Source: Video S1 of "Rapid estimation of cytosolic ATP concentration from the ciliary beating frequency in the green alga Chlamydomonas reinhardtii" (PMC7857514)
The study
The authors work on the link between ATP concentration and ciliary beating in this biciliate green alga. They use 'cell models': cells treated with a nonionic detergent (0.1% Igepal CA-630) that removes the membrane and kills the cell but leaves the ciliary axonemes and cell body in place. ATP, with or without ADP, is then added in a defined buffer.

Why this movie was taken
It shows wild-type cell models in buffer containing 15 mM Mg2+; for Video S1, with 0.2 mM ATP plus 0.01 mM ADP (20:1). The other videos use 0.5, 1.5 and 2.0 mM ATP. There is one panel, with bright objects on a black background, consistent with dark-field microscopy; no fluorescent marker is described. Frame interval, playback speed and scale are not given.

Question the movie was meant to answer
How do the demembranated cells behave at this ATP concentration, and do they move?

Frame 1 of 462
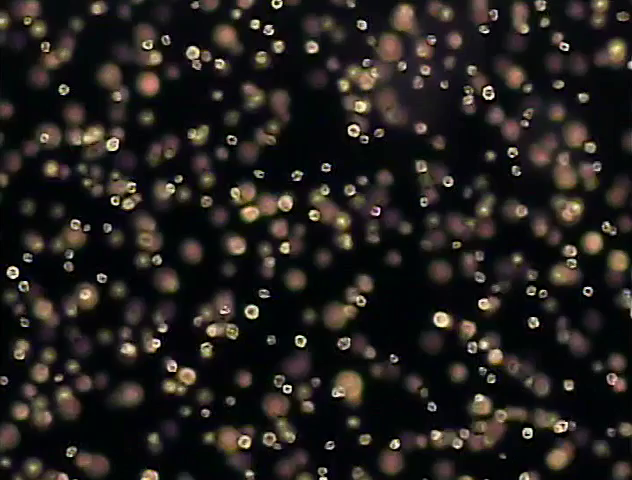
These Chlamydomonas cells are dead, yet their swimming machinery may still work. In a living cell, two anterior cilia beat in a breaststroke and pull the cell forward. Each contains an axoneme, nine doublet microtubules around a central pair, and dyneins split MgATP to slide the doublets; structural links and regulation turn that sliding into bending. Normally the cell's metabolism supplies the ATP. Here detergent has removed the membrane, so the cytosolic nucleotides should be lost and the added buffer sets the supply: probably 0.2 mM ATP with 0.01 mM ADP, if this is Video S1. In earlier work on cell models, beat frequency rose with ATP over the low range, and ADP also modulated dynein activity. The test is whether this dose lets enough dyneins cycle in coordination to propel the bodies, with no signalling or metabolism to help.

Several hundred cell bodies remain as compact, rounded units, many with a scattering rim around a darker interior, so extraction has not broken them apart. They lie at many depths, as the mix of sharp and defocused bodies shows, and most are separate, so many have room to swim. The cilia are not resolved, and one frame cannot distinguish swimming from drifting; displacement of individual bodies in later frames must answer that.

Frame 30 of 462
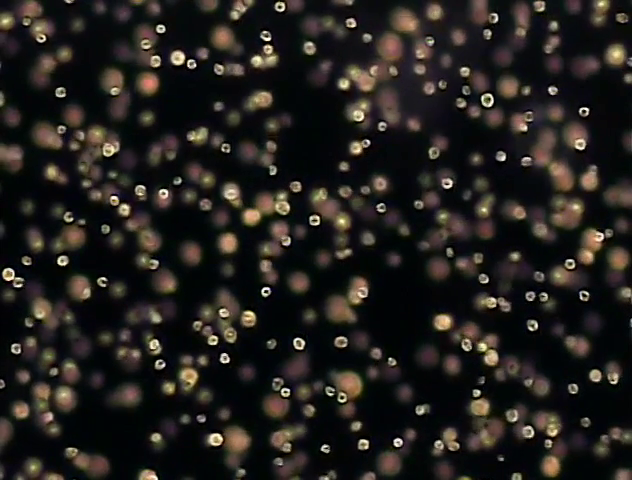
Some of the cell models are moving under their own power, so their axonemes probably still turn ATP into coordinated beating without membrane or metabolism. Near the middle of the field, two sharply focused bodies travel steadily the same way by about one and a half body diameters. A body between them takes a different path, and another, further up, goes nearly the opposite way. Other paths curve: left of the upper centre, a small dim body completes a full loop about half a body diameter across. Brownian motion should not carry bodies this large so persistently, and one uniform flow would neither split these headings nor turn one body in place. Local convection remains a weaker alternative, because the cilia are not resolved.

A loop this tight suggests one working cilium, a very unequal pair, or a helix seen end-on. Demembranated uni1 cells, which have a single cilium, also rotate (PMC12053360).

The response is uneven: many defocused bodies, and some sharp ones, scarcely shift. These may have damaged or lost cilia, or be stuck to the glass. Without a frame interval, displacement gives no swimming speed, and so no test of the ATP dose.

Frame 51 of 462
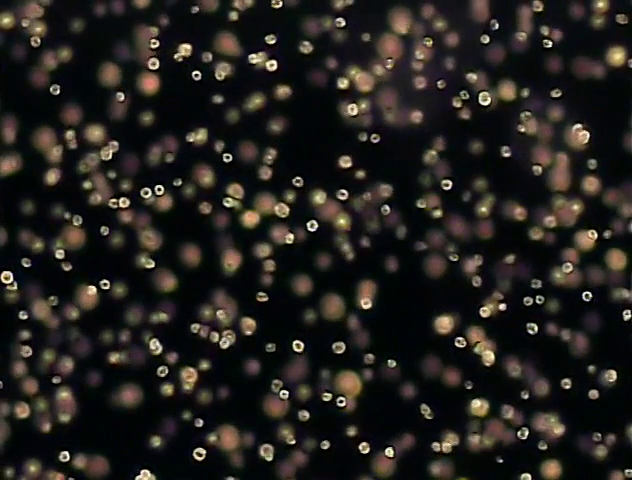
The reactivated cell models keep swimming on independent courses, so each body's own axonemes are probably driving it. The clearest evidence is two small bodies just above the middle of the field: they start within about three body diameters of each other and move in opposing directions, one down and one up. Local convection could hardly carry such close neighbours opposite ways, though different depths leave it possible. The moving bodies cover about one to two diameters at a fairly even pace, so there is no sign yet of ATP running short.

One body descends, then curves sideways. In earlier work, the two cilia (cis and trans) responded differently to calcium, so unequal drive between axonemes could bend this path, as could damage to one cilium.

Other bodies, sharp and defocused, stay nearly still. At least one strongly defocused body below centre does travel, so motility is not restricted to the focal plane.

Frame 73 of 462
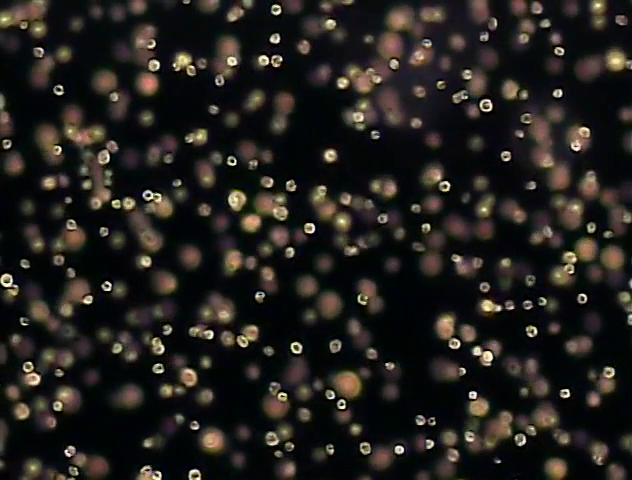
Several cell models are now tracing curved, three-dimensional paths, which fits beating axonemes better than flow. In the upper middle of the field, one body arcs sideways, then down and back while its image broadens and blurs. Its neighbours keep their focus, so it is probably leaving the focal plane. Below and to one side of it, another body crosses more than one diameter at a fairly even pace, and its path bends gently upward. A third descends and then turns sideways. Meanwhile, several sharp and defocused bodies near them shift only slightly, so one shared current is unlikely.

Living Chlamydomonas swim in helices because their beat is slightly three-dimensional and their two cilia pull unequally. If the axonemes retain that asymmetry without the membrane, short stretches of helix could look like these arcs, though damage to one cilium could also turn a body. The moving bodies show no clear slowing, so there is still no sign that ATP is limiting over this interval.

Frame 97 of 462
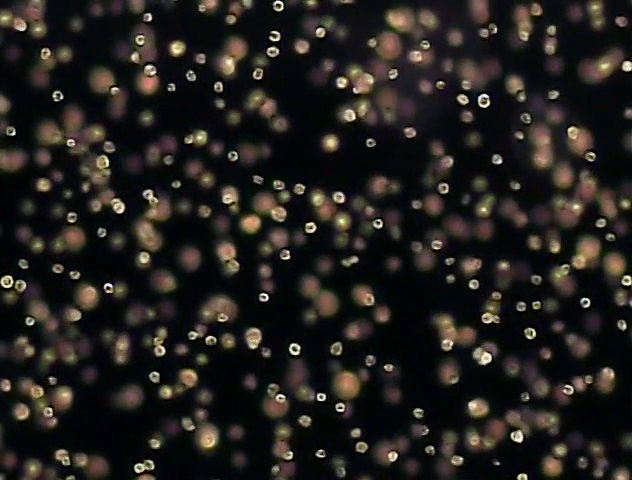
Dynein-driven swimming is now the stronger reading, mainly because some cell models circle while bodies beside them stay put. In the upper part of the field, left of centre, a sharp body traces a nearly closed loop little wider than itself, faster than its neighbours, while a large defocused body next to it hardly moves. Further down, the small dim body that looped at the start is still looping in the same sense. A current would have to swirl on the scale of single bodies to do this. One working cilium, or two that pull unequally, would turn a model steadily one way, as would a helix seen end-on. Some bodies that look still between two frames may therefore be circling.

Beside the larger loop, two close neighbours part: a small sharp one descends by about two diameters, while a bright defocused one climbs by about one and turns sideways. They lie at different depths, so this pair alone does not exclude layered flow. Three neighbours lower down curve toward a shared heading, so local flow may still add to their motion. I see no general slowing.

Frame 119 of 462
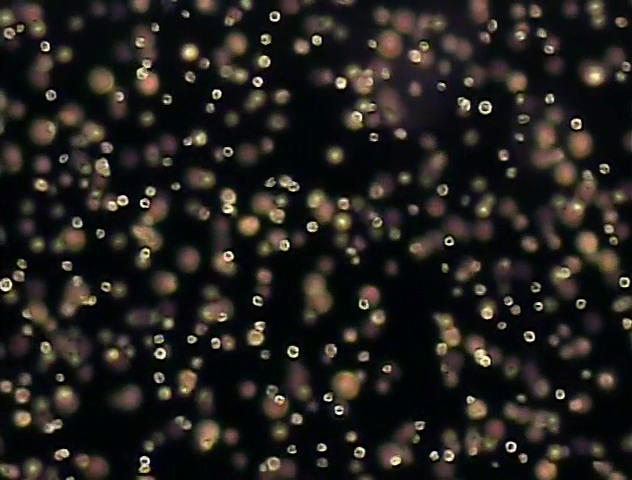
The reactivated cell models still choose independent headings, and three of them now run together. In the row left of centre, the outer two travel toward each other, one by more than a diameter, while the middle one advances and then nearly stops as its neighbour reaches it. All three stay sharp, so they lie at similar depth and one current is unlikely, though a small converging flow is not excluded. Without membrane receptors or signalling they can hardly be steering together, so this is probably chance. The stall may reflect contact or disturbed fluid between bodies, not dynein failure; whether they stick is not yet clear.

Below them, a blurred body climbs about one diameter and sharpens into a crisp rim, then slows in the plane. It is probably swimming through depth as well, so its apparent slowing need not mean weaker beating. Neighbours keep moving, with no general loss of motility that would suggest exhausted ATP.

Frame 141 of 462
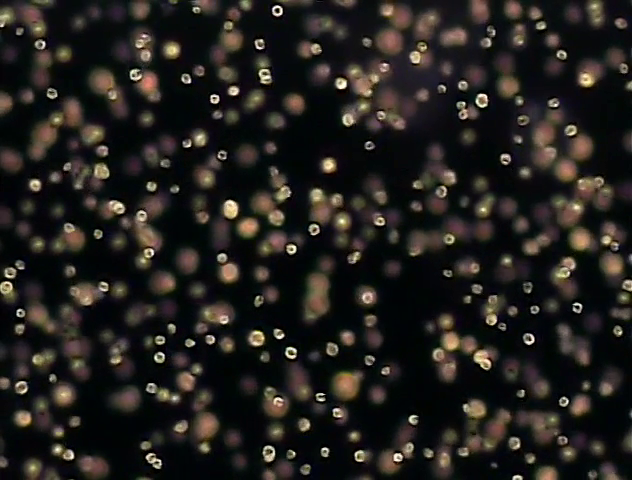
Reactivated cell models are now running into one another, and some stay together. Left of the upper centre, two sharp bodies start more than a diameter apart; one descends while the other moves sideways beneath it, they meet about midway through the interval and then hardly move. Having approached steadily, they probably stopped because of contact rather than ATP shortage. A dead model has no avoidance response, so axonemes could keep beating against an obstacle, or the bodies may have stuck.

The row of three resolves differently: the left two close up and overlap, while the third descends by about one diameter. At least that model was not trapped, so its earlier convergence was no lasting attraction.

Between these groups, a blurred body descends and sharpens into a rim, so it is probably swimming into the focal plane. Elsewhere, bodies keep shifting on different headings, with no general slowing.

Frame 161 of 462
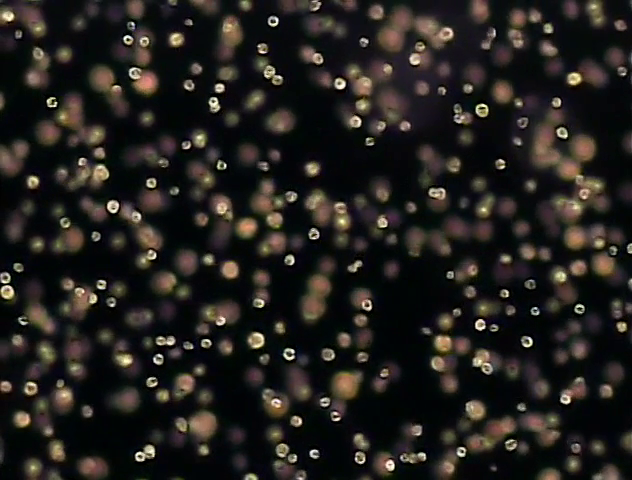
Contact between reactivated cell models looks dynamic rather than a rigid arrest. The pair that had met left of the upper centre slides from nearly overlapping to side by side, which argues against tight adhesion there, though a loose attachment that lets them turn would look similar.

Beside them, a sharp body barely moves while a neighbour slides in from the side by more than a diameter without reaching it, and a dimmer one climbs from below until their images touch. The dimmer body has been looping in one sense since the movie began, about one turn every 50 frames on a path about one diameter wide. Its arrival is therefore the upward arm of its own circle, not an approach to a partner. One working cilium, or two that pull unequally, would keep a model on such a path, as would a helix seen end-on. Circling of this kind can make neighbours seem to meet by chance of phase.

Near the centre, another model runs sideways at an almost constant pace for about one and a half diameters, while a sharp body nearby shifts only slightly. This steady run suggests ATP still supports sustained axonemal work; without a time scale, it gives no beat rate.

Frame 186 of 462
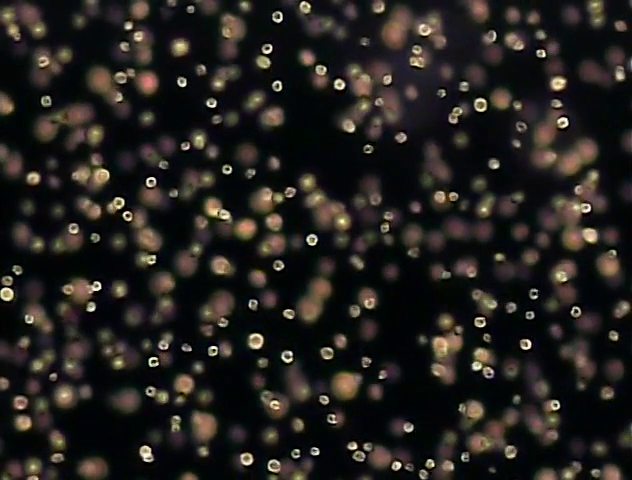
Several close pairs of reactivated cell models are now separating, and at least one of these partings is simply a model continuing to circle. Left of the upper centre, the sharp body hardly moves while its dimmer neighbour swings away below it by about one diameter, loses some focus and then turns. It is completing the other half of the loop it has followed since the start, so no escape from contact is needed. The slight loss of focus suggests that the loop is tilted in depth.

Beside it, another touching pair does part, one body climbing and blurring while the other descends, and a pair just right of centre also opens up. Axonemes that keep beating could slide or turn a model until it swims free, with no avoidance response, but these pairs may also have overlapped at different depths without touching.

Other bodies approach: near the bottom left, two close until they nearly overlap. Further up, another pair converges, one partner descending before it turns sideways, while a sharp body just above stays put. Such mixed partings and approaches favour individual propulsion over one current, and show no general loss of ATP-driven motion.

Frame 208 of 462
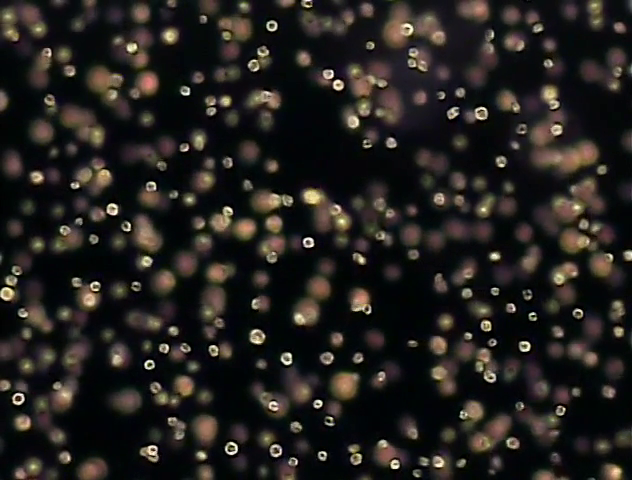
The reactivated cell models can pass through a whole encounter in a short time. In the upper left, one body descends onto another, their images merge midway through the interval, and then two bodies reappear side by side and draw apart. Continued axonemal beating would carry them past each other without sensing, though I cannot say which body left which way, or whether they met at the same depth.

Near the bottom left, the merged image proves to hold three bodies: one sharp model slides beneath two close neighbours, emerges on their far side and then swings back against them. Its movement argues against a rigid attachment, although the other two stay close together and could be tangled or stacked in depth. Beyond that group, one body climbs and moves sideways by just over a diameter at an even pace while its neighbour climbs almost straight.

In the left half, a rimmed body emerges from behind a blurred one that stays put, and runs sideways, so swimming at separate depths also explains some apparent contacts. Dynein-driven motion therefore persists, with no general slowing that would suggest falling ATP.

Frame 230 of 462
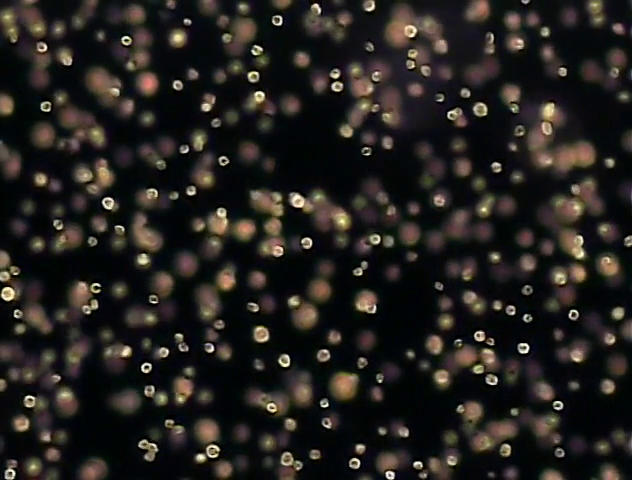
The reactivated cell models still swim on separate headings halfway through the movie, so their axonemes probably have enough ATP to keep beating. In the upper left, two close neighbours swap sides: the upper one runs sideways for about two diameters at an even pace, while the lower one descends, then curves the opposite way on another turn of its habitual loop. Near the bottom, left of centre, two other sharp bodies move apart. One current could hardly separate both pairs.

Left of centre, one body descends until its image overlaps a blurred one, then climbs back about as far. Over the preceding 80 frames or so it has circled in the same sense, about once every 37 frames, so it is probably passing over or under the blurred body rather than being turned by it. Continuous turning with unequal cilia, or a helix seen end-on, explains such a return without contact.

Just above the centre, a bright body moves sideways into focus and meets a sharp one. The three bodies near the bottom left overlap again but have rearranged, so they do not form one rigid clump.

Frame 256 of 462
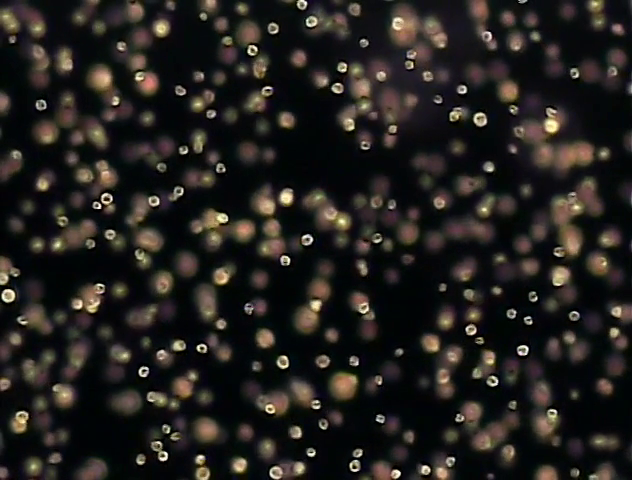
Contact between reactivated cell models is mostly temporary, and a crowded group can loosen while its members still have drive. The three bodies near the bottom left overlap to look like two midway through the interval and then open up: two still touch or nearly touch, while the third now lies about two diameters away. One or more of them is probably still circling, which brings bodies together and apart repeatedly; a loose tangle of cilia that gives way is possible but not needed.

Left of centre, a small dim body slides down onto a larger sharp one, reaches it about midway, and then slips out along its side, as continued axonemal beating against an obstacle could produce. Just above the centre, the pair that met earlier merges into one bright, blurred image, so its members may be stacked in depth rather than attached. Below them, a sharp body moves diagonally by about one diameter while its neighbour hardly shifts, again favouring individual propulsion over flow. Motility persists, with no obvious collapse from ATP depletion.

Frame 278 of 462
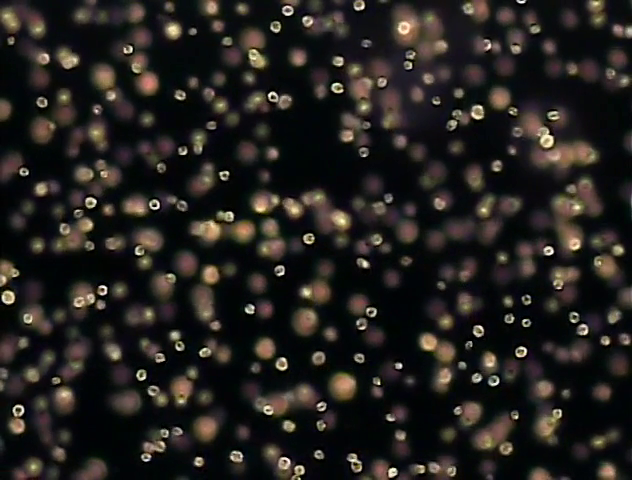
The reactivated cell models still move in ways that suggest separately working axonemes. Left of the upper centre, one blurred body climbs by more than a diameter, curves and sharpens into a rim, while a sharp body edges sideways and then down to meet it. Such opposed paths suit self-propulsion through depth better than one current. Further left, two close neighbours travel sideways together by more than a diameter, so they may share a local flow or be loosely tethered, yet a sharp body just beyond them hardly shifts.

The bright merged image just above the centre descends, dims and broadens into overlapping bodies, and another bright image in the upper right also opens into separate rims. This supports stacking in depth over lasting attachment. Another body moves out and curves back almost to its start, so little net displacement need not mean idle dyneins. There is no general slowing, so ATP depletion remains unsupported.

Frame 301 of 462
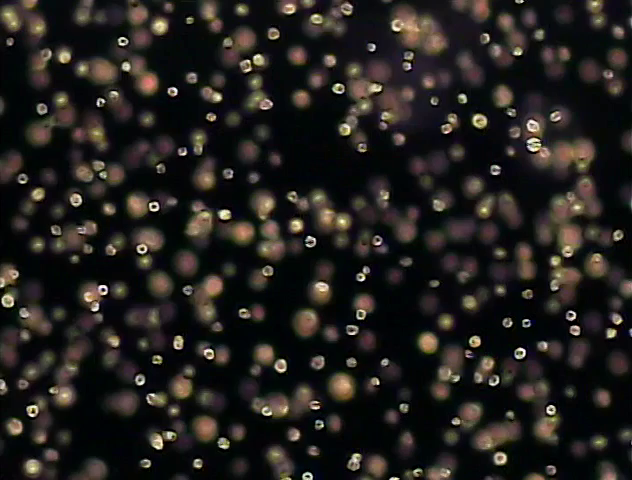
The cell models keep swimming independently, and another close encounter ends with both partners leaving under what looks like their own drive. Left of the upper centre, two nearly touching sharp bodies part: one descends and slides outward by about one diameter, while the other runs the opposite way for about one and a half and blurs, so it is probably also leaving the focal plane. The separation grows steadily, which suits sustained axonemal beating.

Lower down, one sharp body hardly shifts while neighbours on either side of it travel away from it in opposite directions. The stationary model may have lost its cilia or be stuck, whereas its neighbours' dyneins probably still cycle. A small diverging flow could contribute.

Nearby, two adjacent bodies merge into one bright image, perhaps stacking in depth. In the upper right, two rims open apart yet drift sideways together, so shared flow or similar headings may add to their motion. There is no general loss of motility, and hence no sign of ATP exhaustion.

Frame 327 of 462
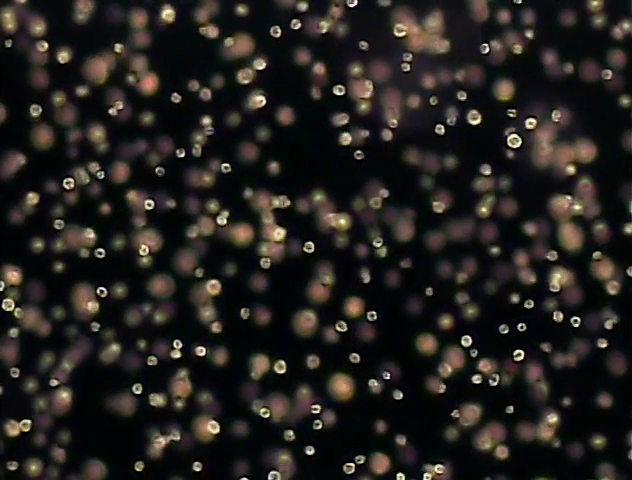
The reactivated cell models are still swimming independently, probably because their dyneins have enough ATP to keep the axonemes beating. Left of the upper centre, one body descends by about one and a half diameters while another, following it, covers more than two and nearly catches up. The follower's pace is steady, whereas a sharp body beside their path barely moves. Unequal beating between models would explain this gap closing; without visible cilia, beat frequency and stroke shape cannot be separated.

Further left, a sharp rimmed body climbs by more than one diameter, opposite to that pair, and another just left of the centre moves sideways and sharpens, probably swimming into the focal plane. The bright image formed by two merging bodies opens again, favouring passing or stacking over firm adhesion.

In the upper right, one of the two rims runs sideways while its partner hardly shifts, which weakens the shared flow I suggested there. There is no general slowing to suggest falling ATP.

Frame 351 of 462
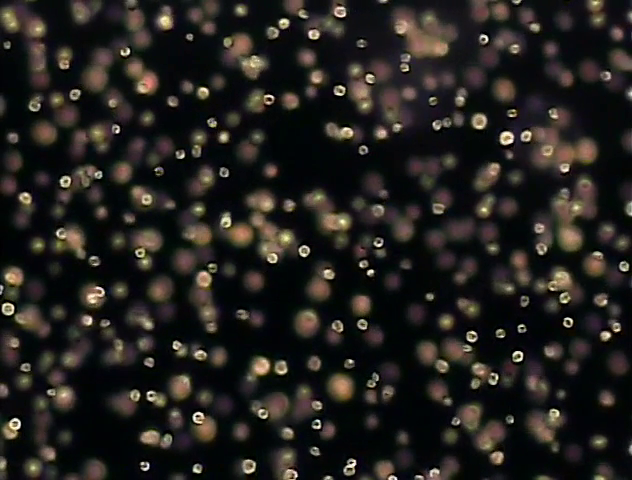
The reactivated cell models still swim past and turn around one another, as expected if each pair of axonemes keeps beating on its own. Left of the upper centre, a bright blurred body and a small sharper one merge into a single image and then reappear with their positions apparently exchanged, the blurred one having travelled diagonally at a fairly even pace. Their difference in focus suggests that they passed at different depths.

Further left, a nearly touching pair parts steadily: one body descends by about two diameters while its partner climbs slightly and blurs. Above them, a blurred body runs sideways and sharpens, slows, then reverses almost to its start. A helical path or unequal drive from the two cilia could produce this turn; a dead model cannot be making a signalled avoidance response. Nearby sharp bodies barely shift, so one shared current remains unlikely. There is still no general slowing to suggest ATP depletion.

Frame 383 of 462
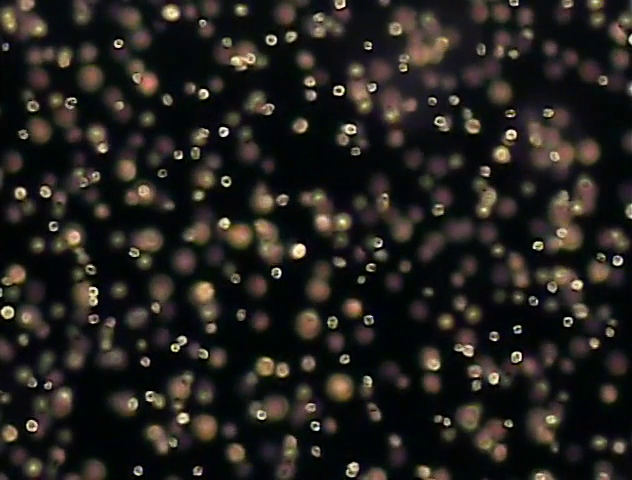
Axonemes in many of these cell models are probably still beating: the longest runs cover about two and a half diameters over this somewhat longer interval, similar to the earlier pace. Left of the upper centre, one sharp body descends diagonally at a fairly even rate; below it, another leaves the edge of a blurred body that stays put. Falling ATP should slow such runs, and neither slows clearly.

Between them, two neighbours turn on separate curves. One runs sideways, then descends; the other rises slightly while sharpening, then reverses sideways. A sharp pair just below hardly moves, so a shared current explains this poorly. Helical swimming through the focal plane, or unequal drive from the two cilia, would fit both paths.

Near the centre, a blurred body slides onto an almost stationary sharp one and they merge into a single bright image. They may be touching or stacked in depth, and only a later separation would argue against attachment.

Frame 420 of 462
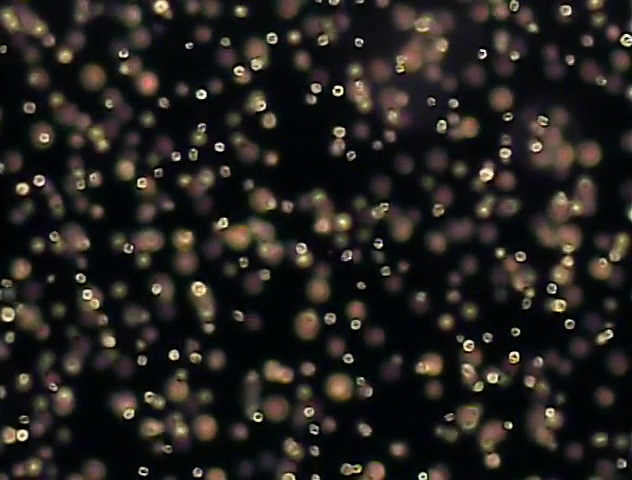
The reactivated cell models are still turning as much as they run, as they have throughout, which fits axonemes that beat continuously but with unequal drive from the two cilia. Left of the upper centre, two sharp bodies approach from opposite sides until they nearly touch. One then climbs and doubles back, while the other curves beneath it and also returns to its own side. Two bodies just below hardly move, so a shared current is unlikely. Contact could have deflected the pair, but circular or helical paths would turn them too; a signalled avoidance response is not available to dead models.

Lower down, another sharp body traces a nearly closed loop just under one diameter across. It completes about one turn in the 37 frames of this interval, the same sense and nearly the same rate as in its earlier loops, so its drive has not visibly weakened. Such turning shortens net travel without slower beating or falling ATP.

The bright merged image near the centre opens early into a sharp body above a blurred one, which argues against firm attachment and favours stacking in depth.

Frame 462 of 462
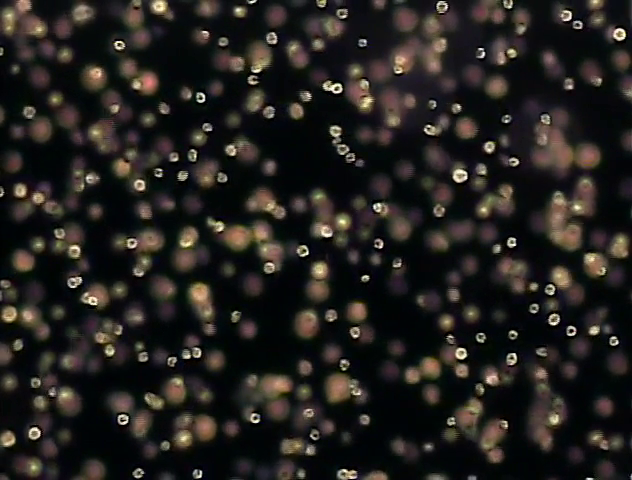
The reactivated cell models are still swimming as the movie ends, so ATP probably remains sufficient for axonemal beating. Left of centre, a sharp body climbs steadily, turns sideways and then slows, leaving the blurred body behind it in place. To its right, another sharp body curves upward and sideways by more than two diameters until it overlaps a blurred one and slows; beside its path, one neighbour hardly shifts and a blurred one descends. These separate paths suit independent propulsion better than a shared current. Slowing at the end of a run could reflect contact, turning through depth or weaker beating.

Lower down, one of three sharp bodies resolves into two, and one of these crosses steadily to the next neighbour, so stacking can hide models.

Overall, many models move and others barely do, with no general slowing. Without visible cilia, a time scale or an ATP-free control here, neither beat frequency nor ATP dependence can be measured.

